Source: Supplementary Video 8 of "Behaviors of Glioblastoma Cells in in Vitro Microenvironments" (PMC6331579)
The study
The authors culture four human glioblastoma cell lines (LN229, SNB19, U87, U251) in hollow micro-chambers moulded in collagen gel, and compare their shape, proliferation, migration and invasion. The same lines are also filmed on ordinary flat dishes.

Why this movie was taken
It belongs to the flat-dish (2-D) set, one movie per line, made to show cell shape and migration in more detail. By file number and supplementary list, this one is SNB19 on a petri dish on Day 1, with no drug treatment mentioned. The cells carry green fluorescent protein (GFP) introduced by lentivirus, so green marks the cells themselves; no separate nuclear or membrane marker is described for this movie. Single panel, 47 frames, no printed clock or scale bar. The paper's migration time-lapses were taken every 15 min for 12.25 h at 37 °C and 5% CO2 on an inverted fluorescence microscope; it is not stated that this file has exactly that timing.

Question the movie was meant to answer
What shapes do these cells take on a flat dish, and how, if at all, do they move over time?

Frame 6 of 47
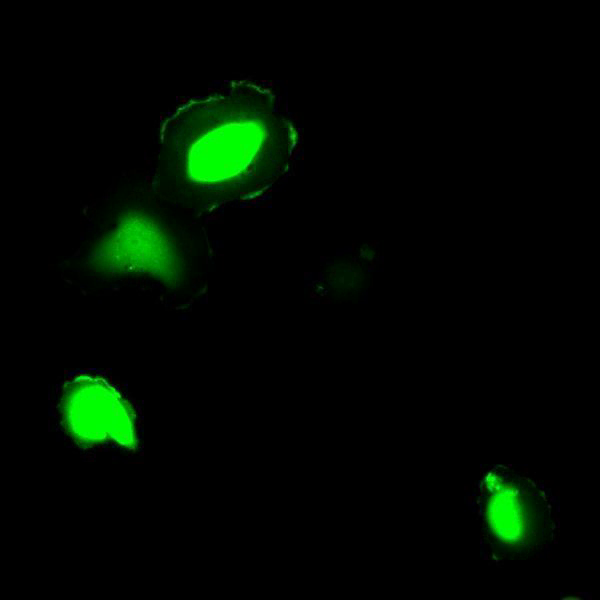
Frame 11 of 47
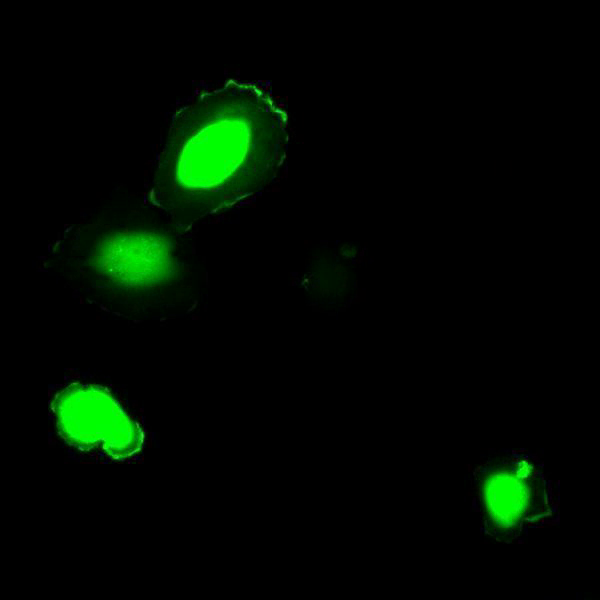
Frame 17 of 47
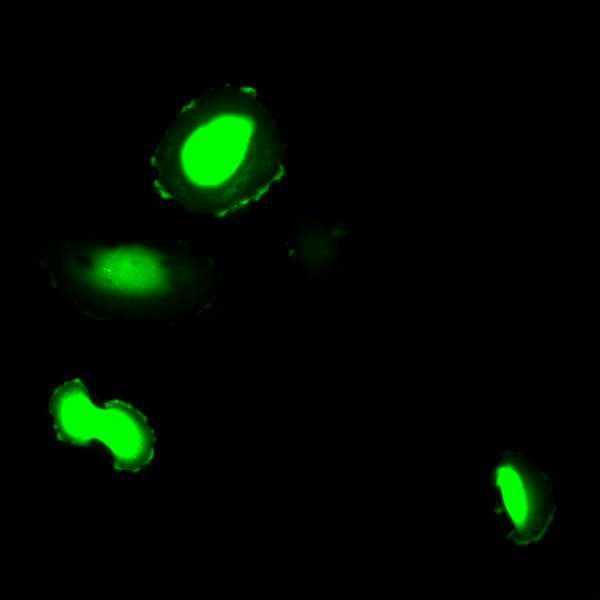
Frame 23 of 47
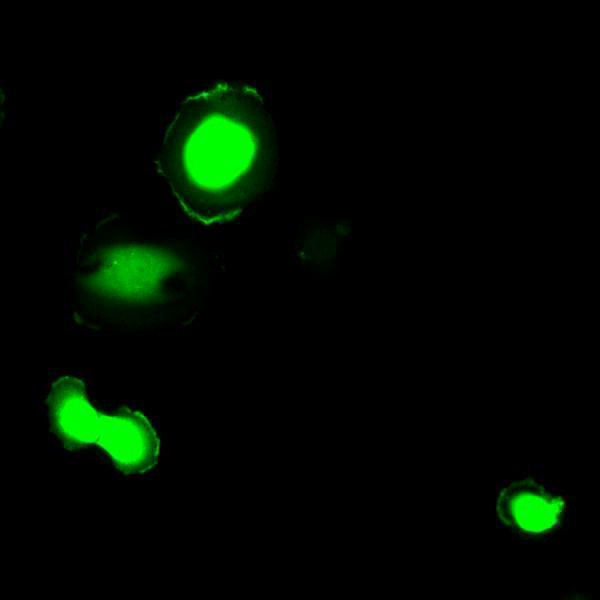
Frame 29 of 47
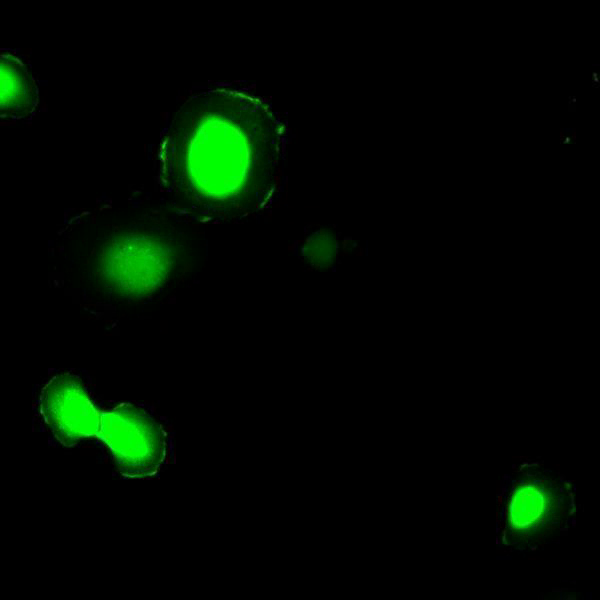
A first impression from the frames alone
The thick body turns slowly in one sense by about a quarter-turn while its lamella stays put. The notes follow this cell's ruffles and small travel but not its central body. The long axis is oblique in frames 6-17, near vertical around frames 28-33, and oblique on the opposite diagonal by frames 43-47. The apparent turn keeps one sense for hours. Nuclear and cell-body rotation by dynein or actomyosin torque is known in other cells, and discoid cells can develop chiral actin flow. A cell that is not migrating might spend its force on internal rotation. The main alternative is that the body passes through a round form (frames 22-25) and re-elongates along a new axis without rotating. Saturation hides any internal landmark.

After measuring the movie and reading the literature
Bright cell body changes direction; rotation not shown
The bright middle of one disc-shaped brain-tumour cell ends up pointing about 100 degrees away from where it began, largely through two jumps, of which the first looks like reshaping and the second could be either reshaping or turning.

Whether the inside of this cell rotated cannot be decided: its centre is saturated and it is the only disc cell of its kind in the movies opened.

The fried-egg cell is a ruffled disc around a very bright, thick centre. The first reader saw the centre's long axis swing by about a quarter-turn. In this one cell the end-to-end change is real: 34° at frame 4, about 134° at frame 43, at two thresholds. The field did not turn, since the adjacent pair changed by 6° net.

A slow, one-way turn inside a still lamella is not what happens. The elongated body of frames 5-20 drifts by only about 17°. The larger changes come in two steps: frames 26-29, after the body has become nearly round, and frames 40-42, from an aspect ratio of 1.17. Intervals above an aspect ratio of 1.4 give 9° of the net 95°; those below 1.25 give 52°. Only 58% of changes are forward. The whole-cell outline shifts too, 41° to 107° to 124°, beside 41°, 95°, 133° for the body.

The two steps differ. In the first, elongation collapses and regrows, and fine contour features match better when left unturned (0.30-0.32) than when turned with the axis (-0.35 to -0.38): reshaping. In the second, turning fits better at one threshold (0.51 against 0.26) and not at another (0.31 against 0.36), so rotation stays open. Summing feature shifts over the whole movie gave contradictory signs and cannot discriminate once shapes turn over realistically. I favour reshaping at about 60%. The outline and body drift together but not frame by frame, so what drives the change is untested. Contact with the left neighbour may have set the first axis.

The dim left neighbour, one cell, has readable landmarks. A nucleolus-like spot and a granule turn about 130° clockwise over frames 7-31 and then partly back, with support from texture, while its outline axis drifts slightly the other way over frames 11-31. So internal turning can happen in this dish, reversibly, and an outline angle does not report it. That undercuts the proposed ellipse-angle test.

The dish figures of the paper show shape, proliferation and migration, not orientation, and the text passages read do not report rotation. Nuclear boundaries following the cell boundary are known, as is chiral nuclear rotation in disc-shaped epithelial cells and fibroblasts. A short exposure with a nuclear marker over many discs would decide it.

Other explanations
Real internal rotation of body/nucleus (about 25%; motor untested). For: second-step features at threshold 200; net turn near 100°; and internal turning in 1 of 1 neighbour with readable landmarks. In that dim left neighbour the line joining a nucleolus-like dark spot to a bright granule turns about 130° clockwise (50° at frame 7 to -81° at 31), then about 55-65° back by 38-40. Texture agrees: about -118° for frames 5-31 (my sum of a check lags) and -128° in the even-frame series of; the odd-frame series is noisier, with lags at the search limit. Correlation mostly 0.5-0.8 against a mirror mean of 0.46. The tracker may switch granules in frames 7-10 and loses the spot in 42-47. Against: the neighbour's outline axis went 177°→203° (counter-clockwise) over frames 11-31 while its landmarks turned clockwise, so outline angle is a poor proxy; the turning reverses; first-step features.
Chiral swirl with a fixed sense (about 5%, within the 25%): 1 cell, sign test mostly not significant; neighbour first turned the other way.
Contact with the left neighbour set the first axis (about 25% as contributor, not exclusive): direction to neighbour 48-55°, body 30-50° in frames 4-20; near-contact frames 7-10. Does not explain later axes.
Tilt or focus of a clipped GFP dome (about 10%): not excluded; agreement across thresholds 60-199 speaks against a pure threshold effect.
Field rotation, repeated frames: excluded.

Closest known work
PMC8730821 (passages read): nuclear boundaries move with adjacent cell boundaries. Nearest to the preferred reading; differs: fibroblasts with tracked nuclei, no disc cell changing axis.
PMC12387757 (passages read): isolated, circular, non-migrating Caco-2 cells; nucleus and cytoplasm rotate clockwise at about 50°/h for over 8 h, actomyosin-driven. Nearest to the rotation rival. Same: disc cell with lamellipodia all round. Differs: epithelial, landmarks, n=22, persistent; here about 9°/h if frames are 15 min apart, stepwise, no landmark.
PMC6432717 (passages read): fibroblast nuclei turn counter-clockwise with chiral actin swirl on adhesive islands.
PMC3972233 (passages read): C6 and U87 glioma nuclear oscillation on adhesive lines; a U87 movie legend says the nucleus does not rotate.
PMC2819424 (dynein-driven nuclear rotation, Levy & Holzbaur 2008): tried, unavailable; known only from the reference list in a check.
Left as new: only the anecdote in one SNB19 disc cell, plus one neighbour with reversible internal turning.

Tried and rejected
Internal texture of the bright body: saturated. Red/blue channels: near zero inside. Summed fine-feature lag as a rotation test: inconclusive with realistic turnover. Frame-level body-outline coupling: did not survive detrending or circular shift. Preferred sense: not established. Movie-wide rotation: rejected. Automatic bottom-right, U251 top-left and small U87 angles: near-round, unreliable. A first cross-cell script failed on a wrong start position and was rerun.

